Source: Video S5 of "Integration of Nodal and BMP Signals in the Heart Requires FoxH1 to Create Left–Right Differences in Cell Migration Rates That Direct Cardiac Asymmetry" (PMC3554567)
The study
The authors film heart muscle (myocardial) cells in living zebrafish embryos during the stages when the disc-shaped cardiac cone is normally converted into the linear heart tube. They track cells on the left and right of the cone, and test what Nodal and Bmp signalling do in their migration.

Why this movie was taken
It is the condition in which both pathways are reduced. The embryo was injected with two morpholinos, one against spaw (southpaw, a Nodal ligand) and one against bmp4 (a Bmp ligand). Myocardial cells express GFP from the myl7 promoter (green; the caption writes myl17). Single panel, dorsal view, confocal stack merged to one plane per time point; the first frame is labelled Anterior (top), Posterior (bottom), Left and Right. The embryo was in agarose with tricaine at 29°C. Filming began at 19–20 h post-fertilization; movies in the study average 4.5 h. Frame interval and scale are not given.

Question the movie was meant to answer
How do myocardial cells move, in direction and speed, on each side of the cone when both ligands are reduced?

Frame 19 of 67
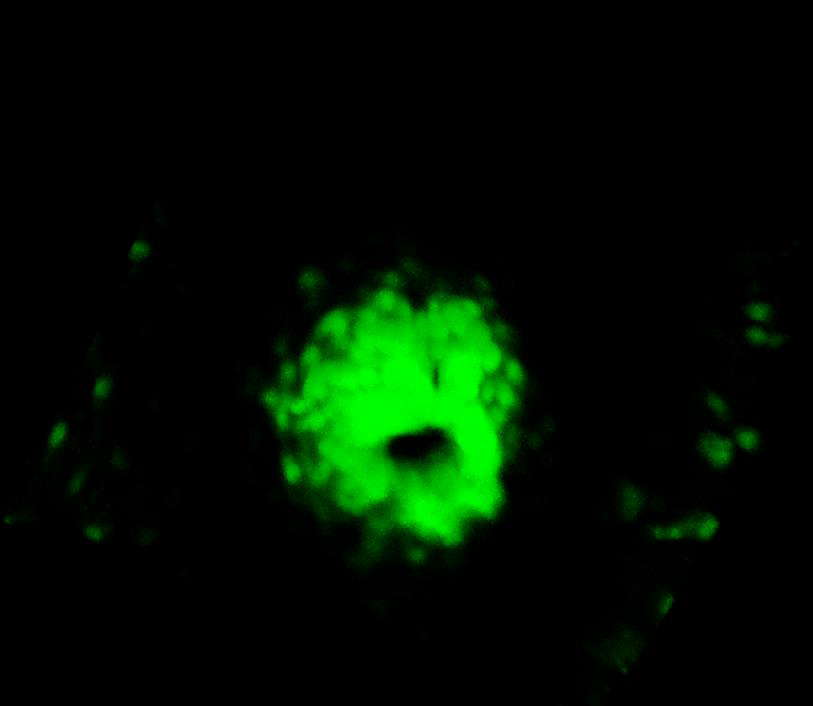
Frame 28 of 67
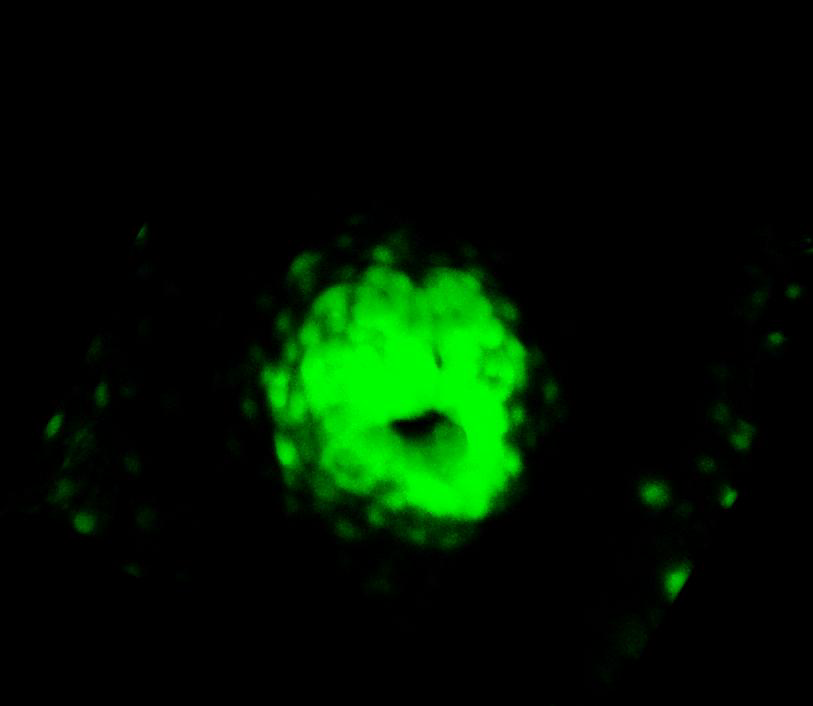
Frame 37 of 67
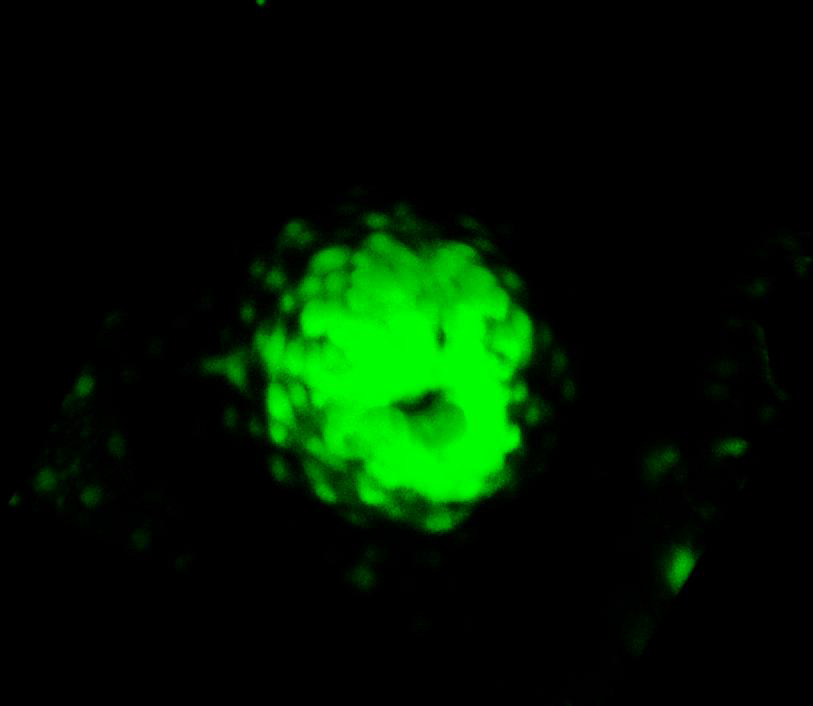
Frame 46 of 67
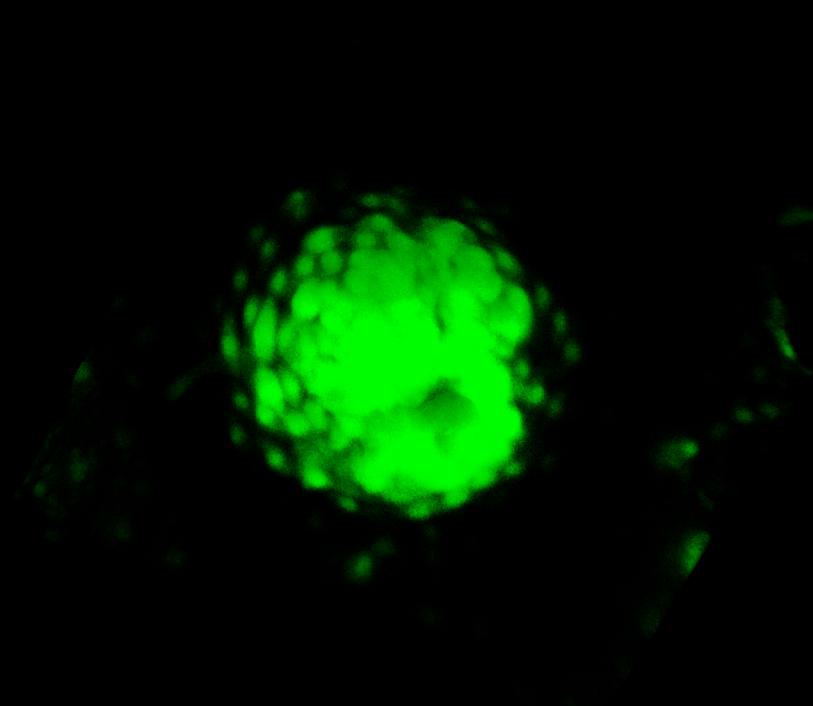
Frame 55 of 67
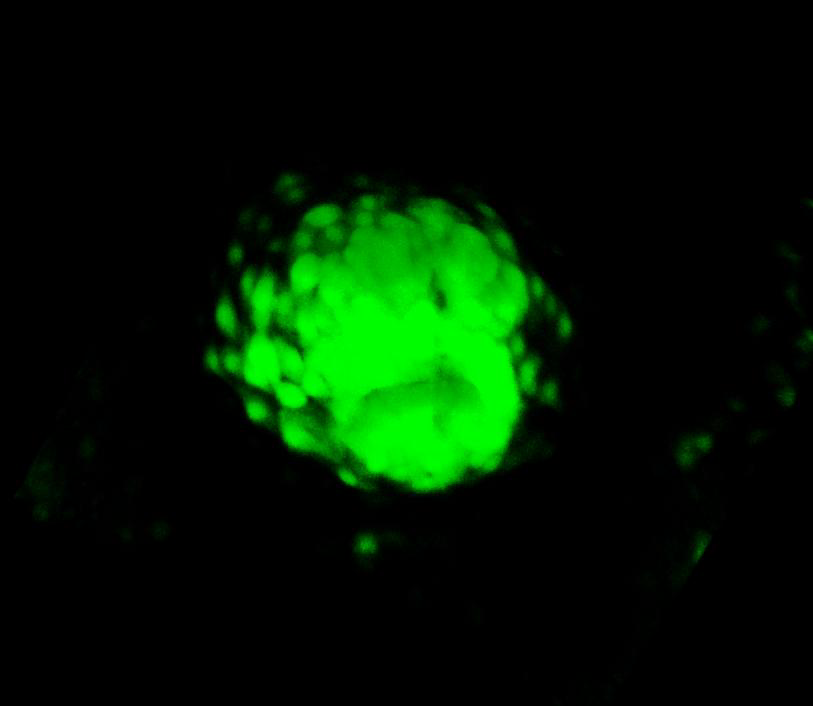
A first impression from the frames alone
The lumen folds or closes asymmetrically: a sharp lip on the right first, then a groove reaching left. From about frame 21 to 44 the posterior lumen fills with graded myl7 signal. Its right boundary is a crisp, convex edge, while the left side fades without an edge. Only around frames 46-51 does the groove extend left and become a broad transverse arc. In other work on normal zebrafish hearts, myocardium involutes asymmetrically, with right-sided cells contributing to the ventral floor of the tube. A right-first lip would suggest that some asymmetric involution persists although the cone does not rotate, so the two processes could be separable. A sheet tilted in depth, with its right side in sharper focus, could look the same.

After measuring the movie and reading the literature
Heart-cone opening fills obliquely from behind
In this one embryo with two signals reduced, the hole in the early heart fills obliquely from the back and back-right, but the clipped, flattened movie cannot show whether the right wall folds first.

The deciding test, transverse reslices of the stacks, cannot be run: only merged planes of one double morphant are available. During normal zebrafish heart-tube formation the cone rotates and its right side rolls under to become the tube floor. The first reader suggested that this embryo, depleted of Spaw and Bmp4, still folds right-first.

Part of the observation is real. A graded shelf enters the lumen from behind, wider on the posterior right than the posterior left (38 against 20 pixels at frames 28-35). The front rim stays sharp, and the back half fills before the front at 3 of 3 brightness levels. A transverse arc follows from about frame 48.

The sharper claims fare less well. Over five sampled frames from 17 to 33 the left edge at the lumen is about as steep as the right; the right rim has the narrower ramp only from about frame 41. At low contrast the depression already reaches as far left at frames 28-37 as at 48-51. The arc emerges around a 4-pixel jump at 46-47 and a 4% brightness drop at 49-50. Clipping grows about twelvefold by frame 46, and the right wall is the brighter one early.

Other embryos give mixed evidence. The wide posterior-right shelf repeats in 0 of 2 measurable movies: it is on the left in the spaw morphant and symmetric in the bmp4-heterozygous spaw morphant. Against my reading, the right half of the lumen fills before the left in 3 of 3 testable movies; the lead is 5-10 frames in the other two and falls from ten frames to one in this movie as the level rises. Also against it, in the other two the front half fills before the back at several settings. This measure cannot separate filling from the lumen sliding within the cone, and it could not be run on wild type, ntl or midway.

The best-supported reading, about 60% likely, is that posterior cells move forward and under, seen through a tilted or irregular cone. The source paper states that posterior 'center' cells in such embryos travel straight forward and ultimately involute, with tracks in Fig 1F. That the shelf is this floor is inference. I found no statement there on which side closes first. A later study reports midline tubes without rotation, and without left-right differences in convergence, after spaw knockdown.

Residual right-biased folding is neither shown nor excluded. Reslices of all five double morphants would settle it.

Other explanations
(1) Residual right-biased involution without Nodal and with reduced Bmp4: about 20%. For: the right half fills first in 3 of 3 testable Spaw-depleted movies (S5 16/26, 26/31, 32/33; S3 19/28, 26/31, 26/36, 26/32; S4 33/40, 35/41, 36/42, 35/41); wider right-posterior shelf in S5 to frame 43. Against: in S3 the shelf is on the left (posterior-left 16-28 px vs posterior-right 6-14), in S4 it is symmetric (6-9 vs 7-10 from frame 15); in S5 the lead shrinks to one frame at level 160; the test uses accumulated whole-cone registration and responds equally to the lumen sliding sideways; no WT positive control could be run.
(2) A single tilted sheet with no fold: about 15%. For: a merged plane cannot separate overlap from tilt; lopsided from frame 1. Against: the dark hole really closes, its minimum rising from 0 to about 173.
(3) Purely display: about 5%; clipping and steps at 46->47 and 49->50 shape the edges and arc, but brightness drift alone does not explain a moving posterior boundary.

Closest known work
Nearest: PMC3554567 (source, opened): same embryos; posterior center cells involute in Nodal/Bmp-deficient cones; no left-right order of lumen closure found. Next: PMC9492702 (passages opened): the normal right primordium involutes ventrally; in spaw morphants the posterior border did not shift (7/9), the tube forms at the midline and left-right differences in convergence are lost. Same stage and promoter; no bmp4 knockdown, and the passages read do not give the sidedness of the lumen lip. PMC8230053 (review, passages opened): normal cone apex tilts right with an involute on the right; cites Rohr 2008. PMC12539208 (passages opened): spaw mutants mainly jog at the midline; involution appears only in a reference title in those passages. PMC10560569 (passages opened): wnt9 loss, no match. Rohr 2008 was not found in the open set and was not read. Left as new: only the untested right-before-left order of lumen closure without rotation.

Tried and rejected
Not runnable: transverse reslices, a second double morphant, a membrane marker. Edge steepness as a lip detector: left and right comparable, confounded by clipping. Hole-filling for the extent of the groove: the left end flickers with threshold. Lumen tracking in S1, S2, S6: the tracked minimum is bright (S1 142-173, S2 up to 145, S6 96 at the start) or wanders, so those numbers are not used; the fill-order run failed to seed there, so it has no WT positive control. Mis-framed S2 crops in a check not used. First registration attempt failed. The fill-order test is consistent for right/left but inconsistent for front/back in S3 and S4, so it is treated as weak.

